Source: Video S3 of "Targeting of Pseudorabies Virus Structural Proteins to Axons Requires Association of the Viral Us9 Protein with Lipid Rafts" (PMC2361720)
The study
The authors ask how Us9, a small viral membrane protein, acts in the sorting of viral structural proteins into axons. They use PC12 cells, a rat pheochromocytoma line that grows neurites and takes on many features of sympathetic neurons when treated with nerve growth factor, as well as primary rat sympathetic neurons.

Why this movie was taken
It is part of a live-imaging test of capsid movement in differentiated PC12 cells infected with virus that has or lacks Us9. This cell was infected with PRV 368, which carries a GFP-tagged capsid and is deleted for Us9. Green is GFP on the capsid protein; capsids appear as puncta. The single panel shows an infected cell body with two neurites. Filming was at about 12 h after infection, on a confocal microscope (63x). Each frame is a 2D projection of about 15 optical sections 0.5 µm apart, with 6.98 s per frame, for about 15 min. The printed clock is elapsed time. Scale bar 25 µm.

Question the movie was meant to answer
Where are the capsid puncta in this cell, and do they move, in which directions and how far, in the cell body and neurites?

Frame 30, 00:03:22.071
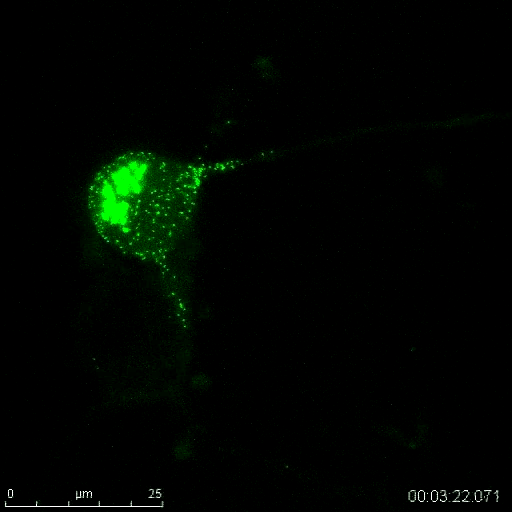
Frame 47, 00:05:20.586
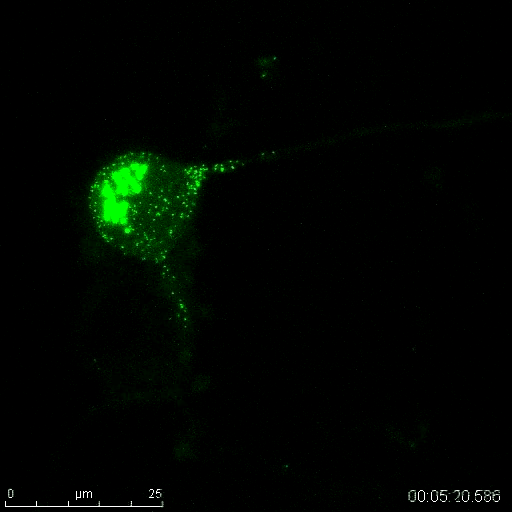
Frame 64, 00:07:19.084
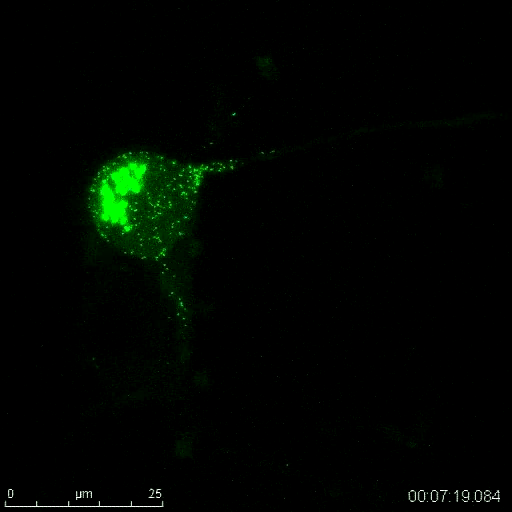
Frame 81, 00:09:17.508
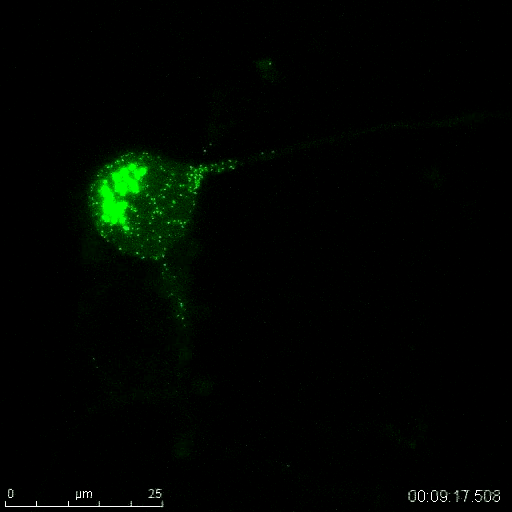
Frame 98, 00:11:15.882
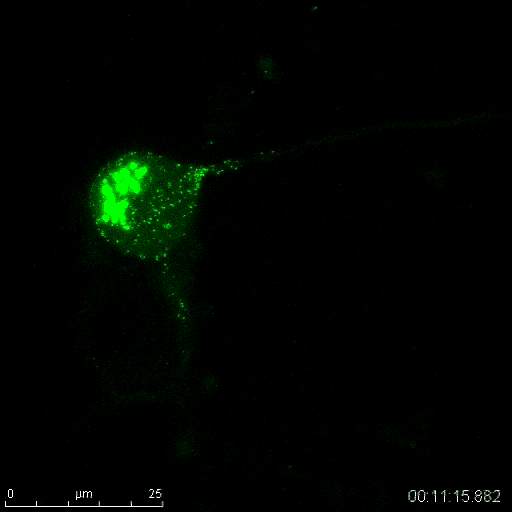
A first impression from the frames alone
Repeated one-way capsid traffic away from a Us9-null cell on a barely visible third process, probably a neighbour's neurite. Seen: six capsids leave the soma edge one by one or in pairs and move outward with pauses and no visible reversal; five leave the field and the sixth is about 27 µm out at the end. The background describes only two neurites and does not explain this traffic. Known: Us9 is needed for axonal sorting but not for retrograde spread. Inference: these are virions handed to a neighbour's neurite and then carried by dynein toward its soma, so cell-to-cell transfer is being caught particle by particle. If the process instead belongs to the infected cell, the movie would show long-distance outward capsid transport without Us9, so ownership of the process is decisive.

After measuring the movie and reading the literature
Virus particles pass to a neighbour, already reported
Six virus particles leave one infected cell lacking the sorting protein Us9 and travel one way along a nearly invisible process that leads to a neighbouring cell, which is real but is what the paper's authors already reported, arrowed in a figure and followed in a second movie.

What cannot be tested comes first. These movies have no membrane fill, microtubule marker, envelope label or motor block, so who owns the process is inferred, and the fusion step, envelope loss and dynein are untested. All transfer evidence comes from one infected cell.

The observation is correct. While the two obvious neurites of this Us9-null cell carry only stationary puncta, single capsids leave the soma along a third, almost invisible process, drawn as a dotted line in the maximum projection. A kymograph along it shows six outward tracks; a parallel path shows none. All six travel 24-31 µm at 0.08-0.17 µm/s with pauses and no backward step above half a micrometre; five of six reach the border.

The hand-over reading is well supported in its main part. The infected cell's long neurite glows with diffuse GFP, while the distal third process does not: 2.6-4.3 against 0.02-0.03 counts, and 28.9 against 0.5 in S4, whose blacks are less clipped. A very thin process would weaken this test. In S4 the path curves up to another cell. Two capsids move along it; one is followed across that cell's edge and to within about 5 µm of a perinuclear cluster, the other is lost on the way. The cluster was present from the first frame and did not grow, so the movie does not show it being built by transfer. Two PRV 368 cells were filmed; the second, S2, shows no moving capsids on three paths. With Us9, in S1, outward tracks are plentiful in both neurites examined.

None of this is new. The paper states that capsids traffic retrogradely from PRV 368-infected cells to uninfected neighbours; the legend of this movie says so; Figure 1E arrows the path and Figure 1F marks the recipient. The authors build it into their model of directed egress. Retrograde spread without Us9 was already known in animals.

The paper gives no speeds. Retrograde capsids are reviewed as moving at about 1 µm/s in both directions; these are about ten times slower and do not reverse, at a stated 37 °C. Frame rate does not explain it, since each was detected in at least 80% of its frames. Surface riding, an endocytic carrier, slow PC12 transport and light damage all fit, and nothing here separates them. The finding is real, mostly correctly interpreted, and already published by the authors.

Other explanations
1. The process belongs to the infected cell, so this is outward transport without Us9: about 6%. For: capsids are first seen at its soma edge. Against: no detectable GFP haze in distal process in two movies, and a capsid continues into another cell. A very thin process and clipped blacks weaken the haze test; no thin process of known ownership was available as a control.
2. Virions ride on the outside of the neighbour's neurite: about 8%. For: slow, one-way motion; MHV-68 virions attach to and move on the outside of membrane fronds. Against: the S4 capsid crosses the neighbour's outline and approaches its nucleus, though a projection cannot exclude travel over the surface.
3. A cytoplasmic bridge or fused contact: about 3%. For: no separate entry step is visible. Against: diffuse GFP does not spread along the process.
4. Noise, drift or compression: under 1%. Six contiguous tracks, empty offset path.

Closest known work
Nearest: PMC2361720 (source; opened): same cell, same capsids, same interpretation. Left over: only track counts, speeds and pauses.
PMC3640521 (review; opened passages): Us9-null PRV retrograde transneuronal spread is unaltered; retrograde capsid transport is about 1 µm/s and bidirectional. Same direction of spread; here about 0.1 µm/s without reversal.
PMC11023632 (opened passages): PRV exits neuron cell bodies by Rab6/Rab8 constitutive secretion; no hand-over to a neighbour's neurite in the passages read.
PMC8906396 (opened passages): averages retrograde nucleocapsid speeds only at or above 1 µm/s, so movers this slow would be left out.
PMC3602541 (opened passages): a Us9 phosphorylation mutant has fewer anterograde capsids, with retrograde counts not significantly different at 8 h but lower at 16 h.
PMC2262946 (opened passages): MHV-68 virions on the outside of membrane fronds; different virus and structure.

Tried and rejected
Drift and noise: rejected by registration and offset path. Outward traffic in the infected cell's own neurites: none in 2 of 2 kymographs. Aliasing as the cause of slow speed: rejected, since each capsid was detected in 80-100% of its frames with steps of at most 0.43 µm/s. Growth of the recipient's cluster during S4: tested, not found. Transfer in S2: tested on 3 paths, not found. S1 as speed reference: tracks too dense at 6.4 s per frame to link. Searches for alphaherpesvirus surfing on neurites and slow retrograde capsids gave no match.

